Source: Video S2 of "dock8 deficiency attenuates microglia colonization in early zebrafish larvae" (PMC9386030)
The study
Dock8 is a guanine nucleotide exchange factor that acts on the small GTPase Cdc42. The authors make zebrafish dock8 mutants with CRISPR/Cas9 and ask what the gene does in macrophages and in microglia, the brain's resident macrophages, during early development.

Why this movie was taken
It follows cells in the living brain directly. Left panel, sibling; right panel, dock8 -15,+5bp mutant (a change in exon 45 that introduces a premature stop codon). Both carry Tg(coro1a:GFP); the authors count the GFP-positive cells (green) in the midbrain as microglia. White dashed lines mark the midbrain. Anaesthetised embryos in agarose were imaged by confocal microscopy from 2.5 to 3 days post-fertilization; the methods give 28-30 z steps of 3 µm, every 2-3 min. Stated durations are 10-16 h (figure legend) or 12-16 h (methods). The printed clock runs from zero to 05:30.650 with no unit, and its relation to those durations is unclear. Scale bar 100 µm.

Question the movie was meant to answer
How do the number and behaviour of GFP-positive cells in the midbrain compare between sibling and dock8 mutant over this period?

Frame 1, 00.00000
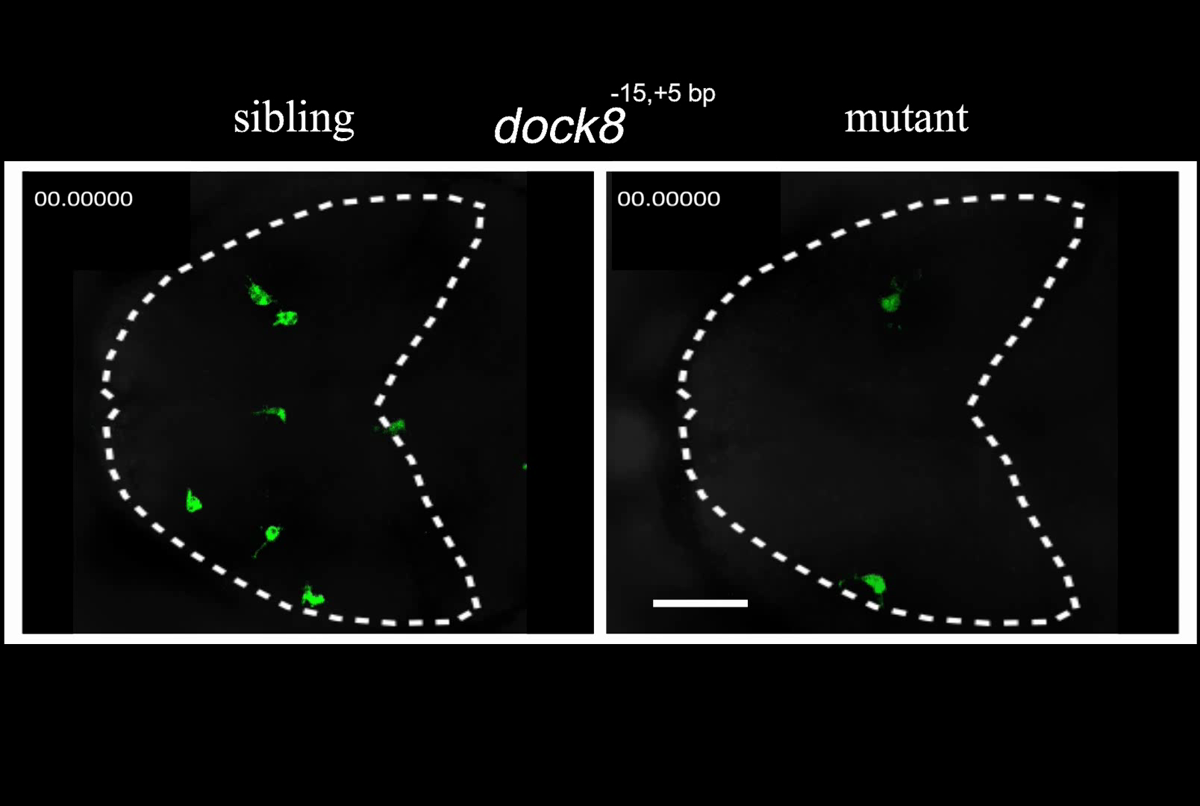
Macrophages are colonising the midbrain of these zebrafish larvae to become its first microglia. In zebrafish, these founders are known to arise outside the brain as primitive macrophages and to settle in the optic tectum, the midbrain roof, after about 48 hours (PMC8651297), drawn partly by dying neurons, which they engulf, and by the Csf1r ligand Il34 (PMC6451432). Crawling through packed neural tissue requires polarised actin protrusions. Dock8 loads Cdc42 with GTP, and Cdc42 helps organise that actin; in human CD8 T cells, losing DOCK8 makes cells overstretch and die as they migrate (PMC13314484). The movie therefore tests whether colonisation and movement need Dock8. The coro1a reporter marks leukocytes generally, so midbrain position supports microglial identity without proving it.

At the start, the sibling midbrain already holds about six cells, with another at its posterior midline border, while the mutant has only two, one of them at the lateral margin. Sibling cells are compact with short or single long processes, as expected of young, mobile microglia, and several contain GFP-free holes that are probably phagosomes, though nuclei could account for some. The mutant's inner cell is dimmer, with faint signal around it that could be thin processes or fragments. One fish per genotype and one time point cannot separate reduced entry from delayed entry, poor survival or fewer precursors.

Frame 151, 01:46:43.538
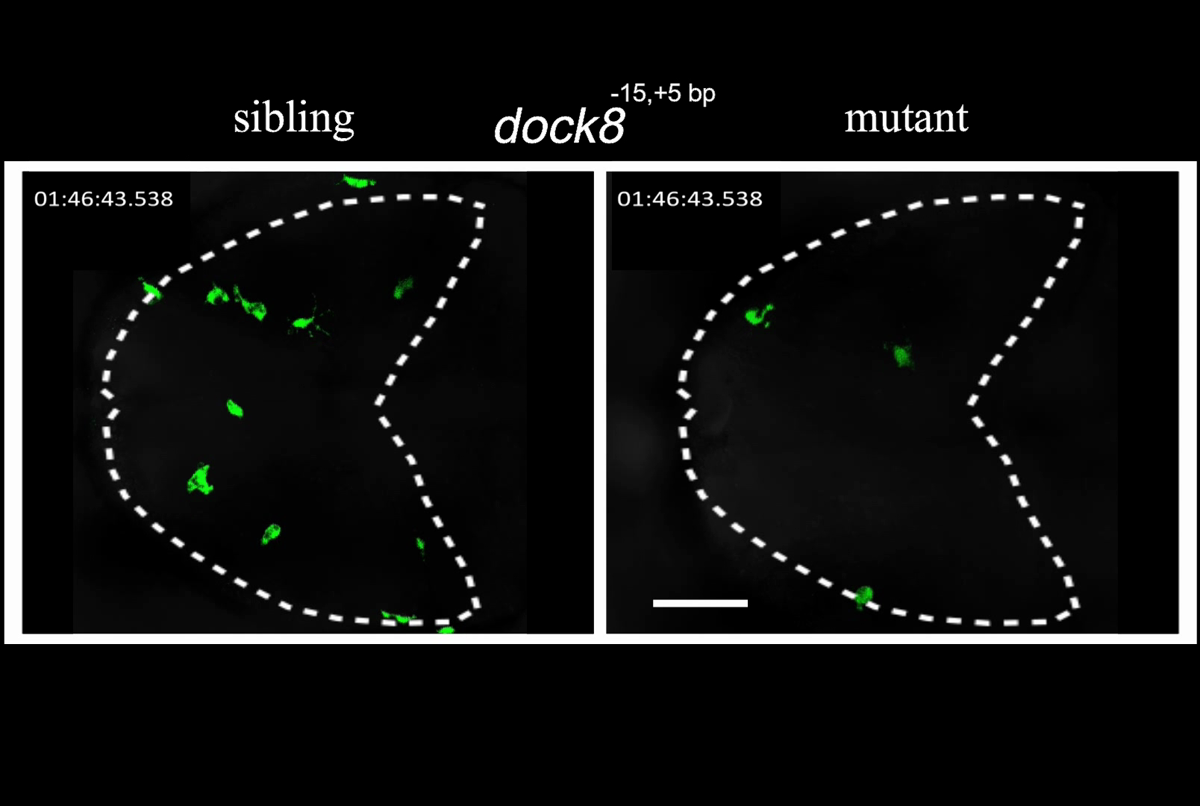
The sibling midbrain is gaining macrophages while its residents keep moving, and the signals inside have risen from about six to eight, with others at the lateral edges. The gain is a net result: one anterior cell shrinks away within minutes and a lateral one leaves across the margin, while a dim cell separates from the posterior midline border and creeps laterally just inside it. The anterolateral pair has become a group of three because a cell appeared some 70 µm away and then joined it, which points to arrival or a depth change rather than division. Two other cells converge anteriorly, touch, and end as one broad outline, perhaps sharing a target. One member of the trio now extends several thin processes, as a cell sampling its surroundings would.

The mutant gains just one cell, late, in the anterior lateral midbrain. Its inner cell drifts slowly some 60 µm, mainly medially, while the lateral cell moves inward and then returns to the margin. The mutant macrophages therefore can still crawl and protrude, perhaps through other Cdc42 activators, which makes scarce recruitment, poor survival or few precursors likelier than outright paralysis.

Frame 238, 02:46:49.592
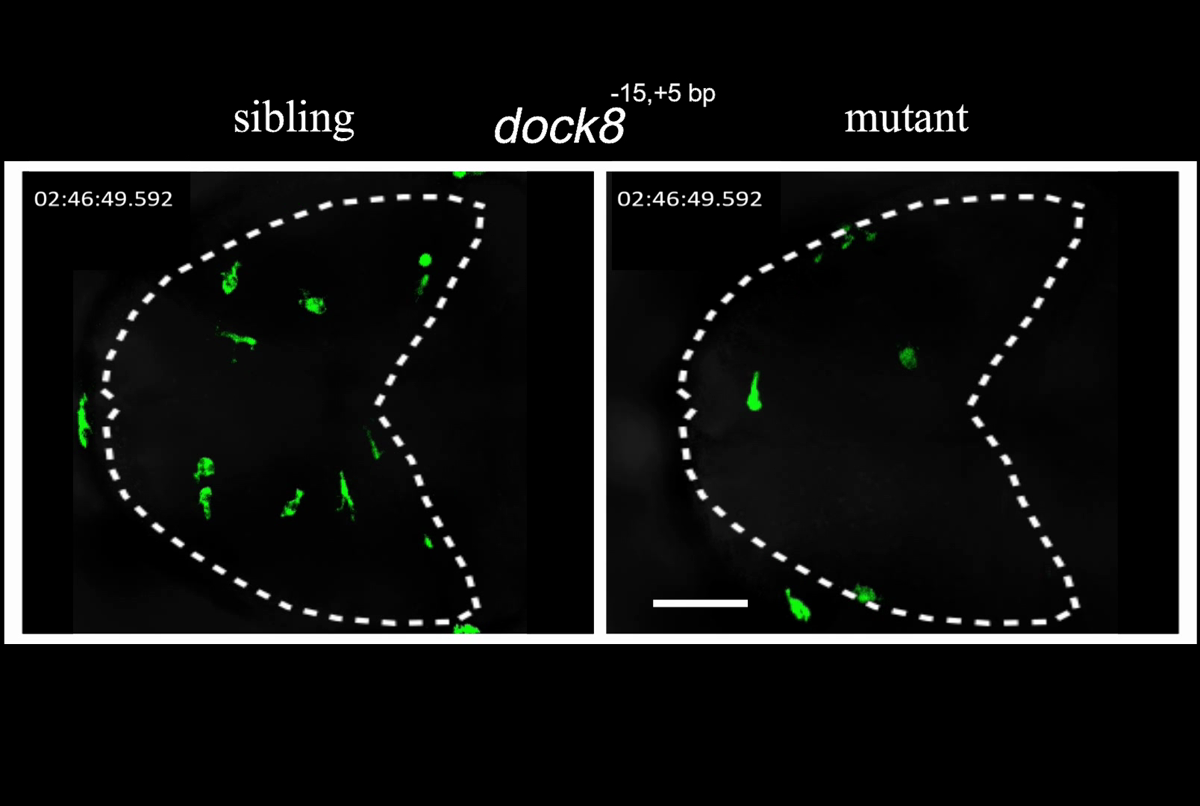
Sibling macrophages continue to fill the midbrain, with roughly ten signals inside, up from eight. Part of this rise is not recruitment: the broad anterior outline opens into the two cells that had converged there, and they stay adjacent without either rounding up to divide. Another gain is a dim cell at the posterior midline border, possibly a recruit. The central cell crawls some 150 µm posterolaterally, changing shape repeatedly, while the branched cell sends a long forked process anteriorly, follows it, then shortens. Its branches thus look like exploratory protrusions rather than settled ramification.

The mutant gains no lasting resident. Its anterior cell branches, stretches thin and disappears; a bright cell then shows up at that margin, dims, and moves about 130 µm anteromedially, either that cell returning or another. A second bright, hole-free cell appears on the other side of the anterior midline and leaves across the far lateral margin within minutes, as a roving leukocyte would. The inner cell has stalled, compact and dim. Small, dim pieces at the lateral margin could be fragments, as DOCK8 loss causes in T cells, or a cell partly outside the imaged depth. Mutant cells therefore reach this brain and move well, so weak retention now joins scarce recruitment as an explanation.

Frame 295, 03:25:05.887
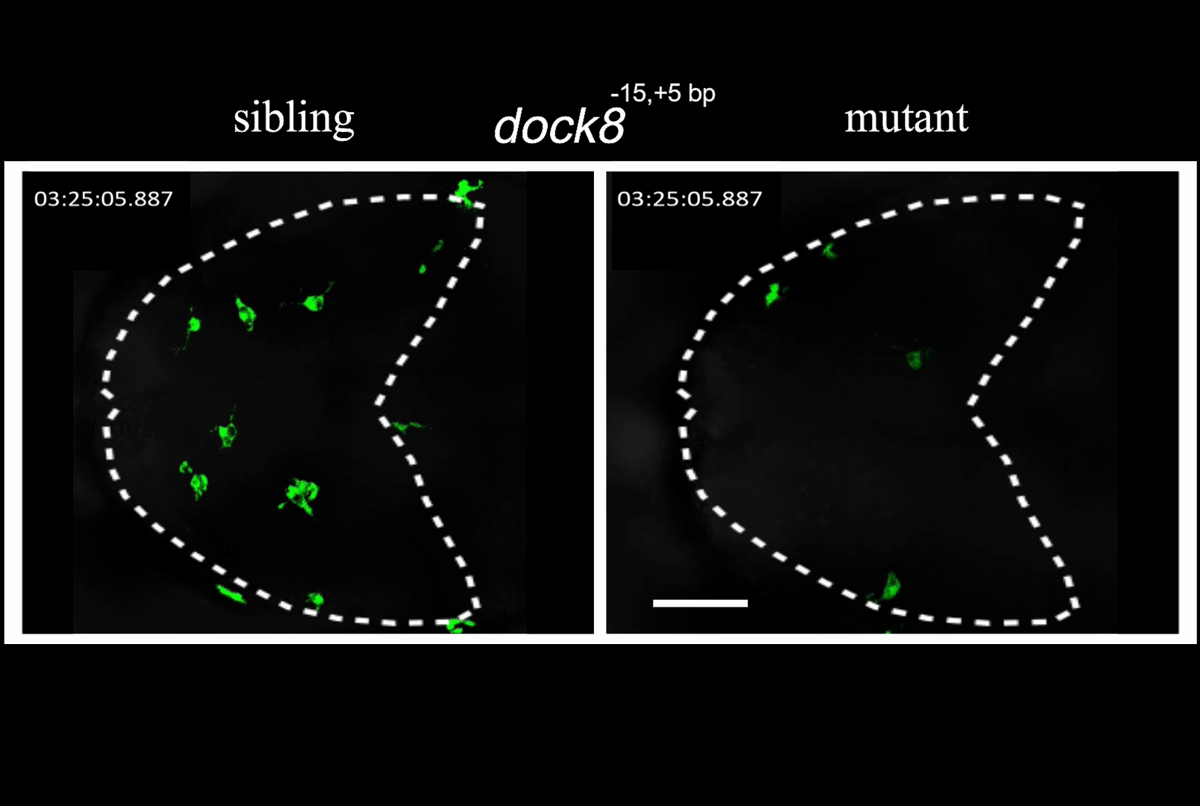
Sibling macrophages have stopped gaining in number, at roughly nine inside, and now patrol more locally. The dim cell at the posterior midline border faded, and a signal later appears just outside it, so it was not a lasting recruit. New signals at one lateral margin may be arrivals. The anterior pair separates to about 60 µm, acting as two independent cells. Several residents barely travel but repeatedly extend and withdraw thin processes, suggesting local surveillance. Two cells converge and form one cluster full of GFP-free spaces, perhaps attracted to the same dying neurons, although projection could merge cells lying at different depths.

The mutant's bright anterior cell is gone early, leaving one dim deep resident that stays put while faint processes come and go. The dim lateral pieces brighten into elongated signal, and one part moves about 90 µm anteromedially, so a cell entering the imaged depth now seems likelier than fragmentation. At the opposite margin, a bright, elongated cell appears inside, passes over the resident lateral cell and leaves across the border, a rover crossing outward. The lateral cell itself stays just inside, with a small GFP-free hole, extending and withdrawing short processes. Mutant macrophages thus reach the midbrain edge and move, but few settle deeper.

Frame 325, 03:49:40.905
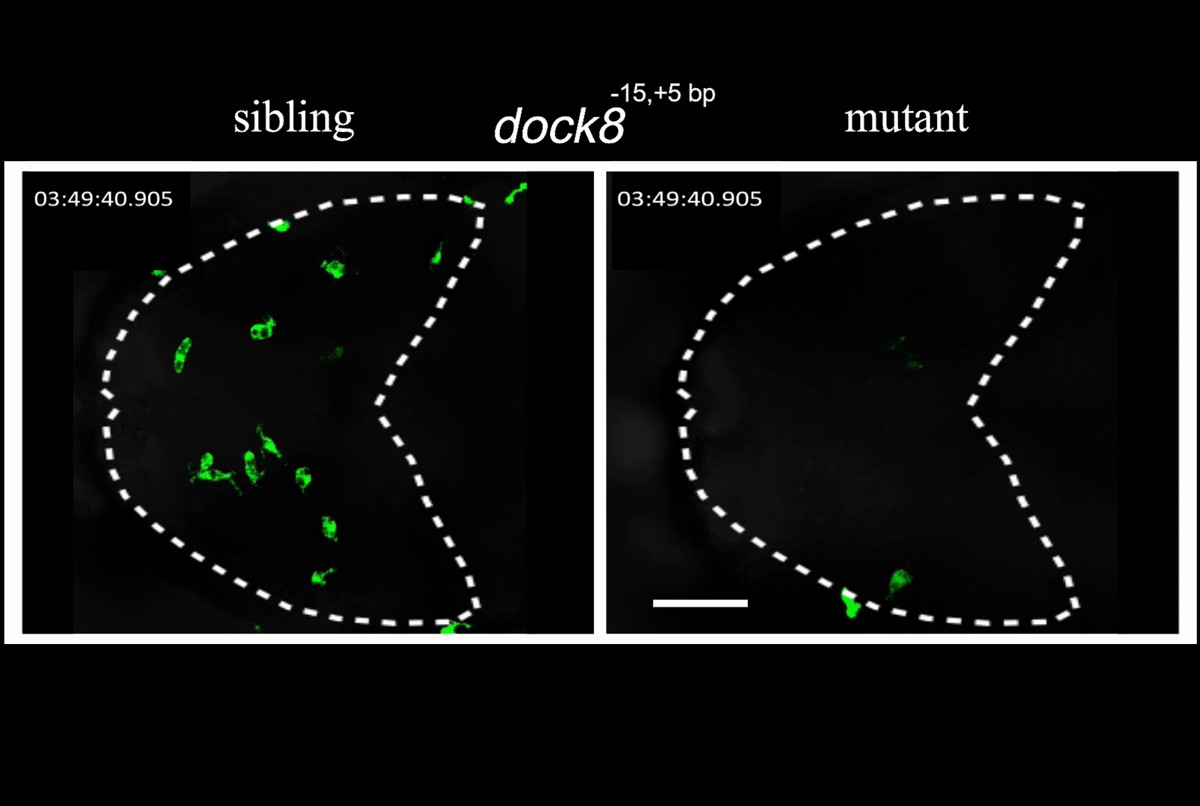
Sibling macrophages regroup, and more enter. The cluster from the last interval opens into at least three cells, so the apparent plateau near nine partly reflected hidden, overlapping cells. One moves anteromedially toward the central cell, and the group briefly forms a touching chain before separating again. These contacts look transient, perhaps because the cells follow a shared cue such as dying neurons. A cell brightens just inside one lateral margin, where only faint signal preceded it, and others reach the opposite margin, fitting continued recruitment. A compact medial signal appears suddenly and dims, so it may be passing through the imaged depth. About eleven or twelve signals now lie inside, with no visible division.

The mutant shows fewer cells without a clear sign of losing them. Its anterolateral cell and its inner resident thin and dim together while each holds its place, which suits a shared shift in imaged depth better than two deaths. The lateral cell stays bright and well defined just inside its margin. A bright, hole-free visitor darts inward across the same margin, disappears, and later sits beside the lateral cell before returning to the border. Supply to the edge thus continues without lasting colonisation.

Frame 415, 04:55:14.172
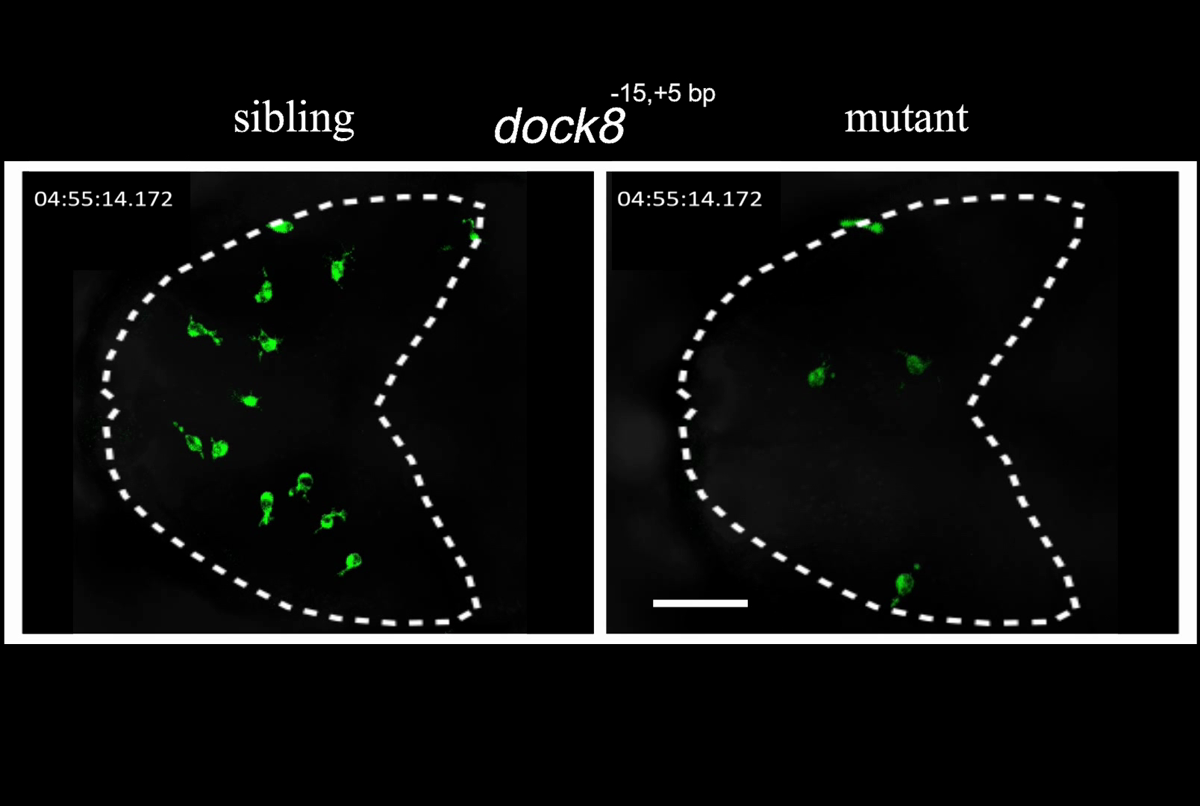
Sibling macrophages spread more evenly while recruitment goes on. Their number inside holds near eleven, but membership turns over: a cell at one lateral margin crawls some 70 µm inward and stays, our clearest entry so far, and another signal then takes its place at the edge. A cell near the posterior border thins and fades, and a bright, irregular cell at the anterolateral margin is only a passing visitor. The chain disperses, and one member reaches the midline. Others keep remodelling processes and rounded GFP-free spaces, fitting continued sampling and engulfment. Spacing may reflect mutual repulsion or scattered dying neurons.

The mutant regains ground. Its inner resident and its anterolateral cell brighten again in place at the same moment, which confirms that their dimming was a depth change. The anterolateral cell then retreats to the margin and fades. A second deep cell emerges dim, while the anterolateral one is still visible, and slowly brightens, so it is a separate cell, probably moving into the imaged depth. A bright, elongated rover crosses briefly on the other side. With the persistent lateral cell, three now lie inside, so mutant macrophages can settle deeper, favouring reduced or delayed colonisation over a complete block.

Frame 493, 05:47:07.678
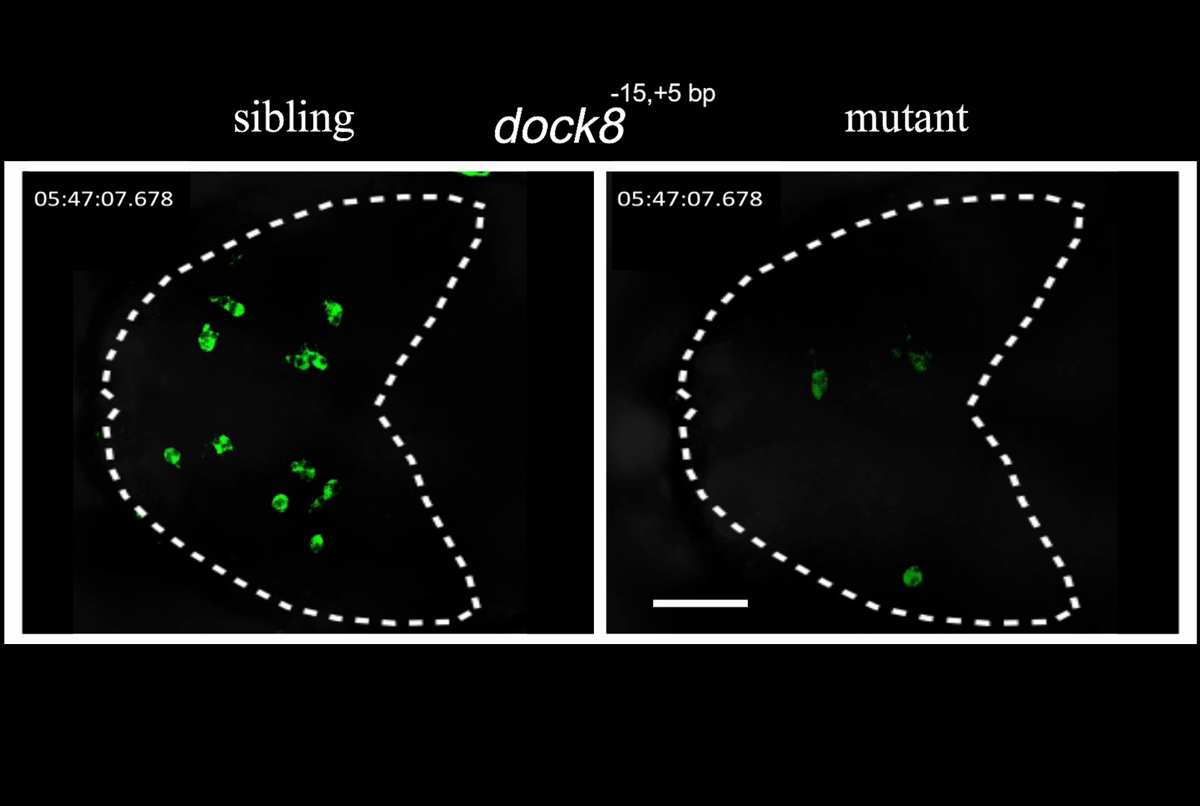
Sibling macrophages hold their number while redistributing, so recruitment has paused or is balanced by loss. About eleven remain inside, allowing two for one touching cluster, and the edge cell at one lateral margin disappears without an obvious entry. The midline cell moves away posterolaterally, shrinks and dims, probably changing depth, then seems to reappear beside a neighbour that has moved posteriorly to meet it. The anterior pair separates to about 50 µm, while a lateral cell moves some 40 µm toward its neighbours. Long processes appear and retract, and rounded GFP-free spaces persist, suggesting continued sampling and perhaps digestion of engulfed material.

The mutant keeps its three residents but gains none. Its marginal cell fades, and faint posterior signals appear only briefly. The two deep cells barely travel; one breaks into dim pieces, though recovery from similar fading earlier argues against calling this death. The lateral cell withdraws its processes and rounds up inside the margin. Mutant cells can therefore stay, but too few accumulate.

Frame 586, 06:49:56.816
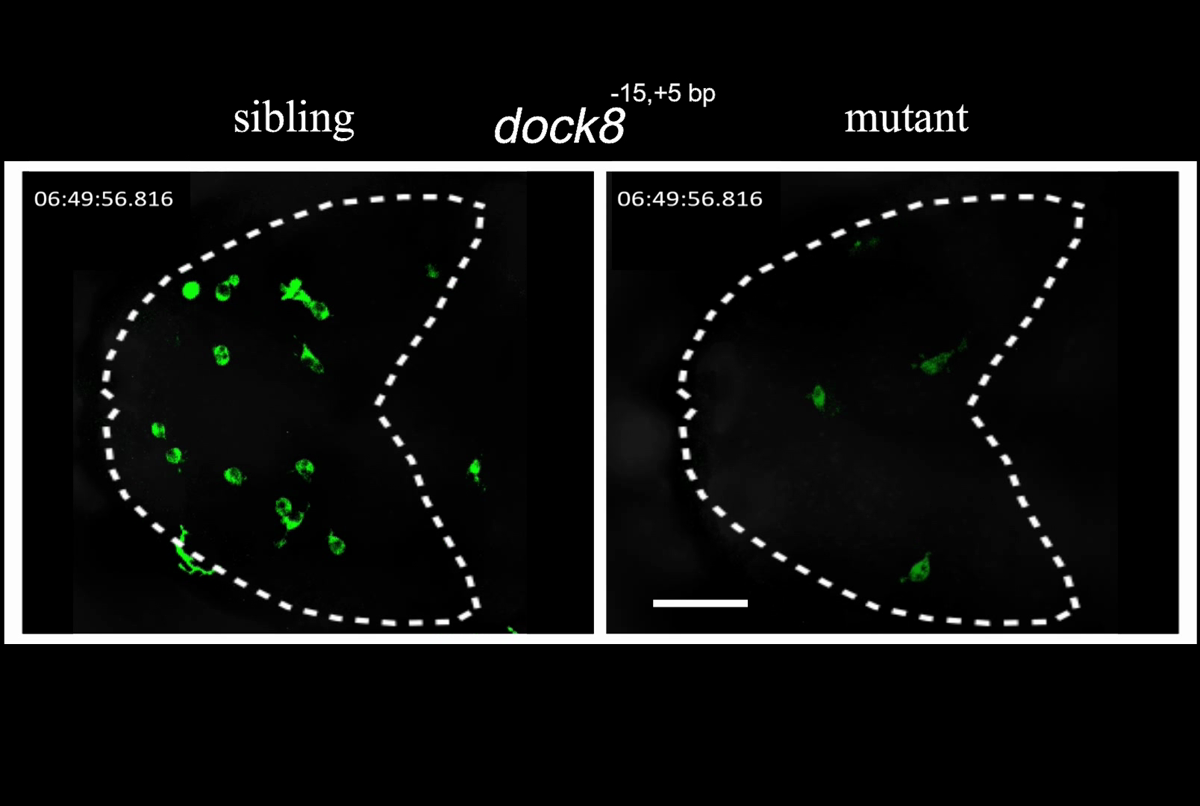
Recruitment into the sibling midbrain resumes, raising the count inside from about eleven to thirteen, plus a dim posterior signal, so the earlier pause was brief. A cell lingering at one anterolateral margin stretches, brightens and darts inward, passing over one resident and ending, bright and irregular, beside a second. It covers some 110 µm in about eight minutes, far faster than residents move, so it may be a roving leukocyte rather than a settling colonist. A bright, round cell then takes its former place just inside the margin. Near the anterior midline, a thin, dim streak precedes an extra compact cell, suggesting arrival from another depth; I see no division. These arrivals and the branched cell still at the opposite margin mostly lack GFP-free spaces, whereas many residents keep them. Perhaps newcomers have engulfed little, although shallow, saturated cells could hide holes.

The mutant keeps three residents. Its fragmented deep cell nearly disappears, then returns intact with a long process, supporting depth change over death; the lateral cell re-extends processes. A bright cell crosses the posterior midline border, runs about 110 µm inward in some eight minutes and vanishes, and a cell at a lateral margin leaves faint signal inside. Poor entry or retention therefore fits better than absent supply.

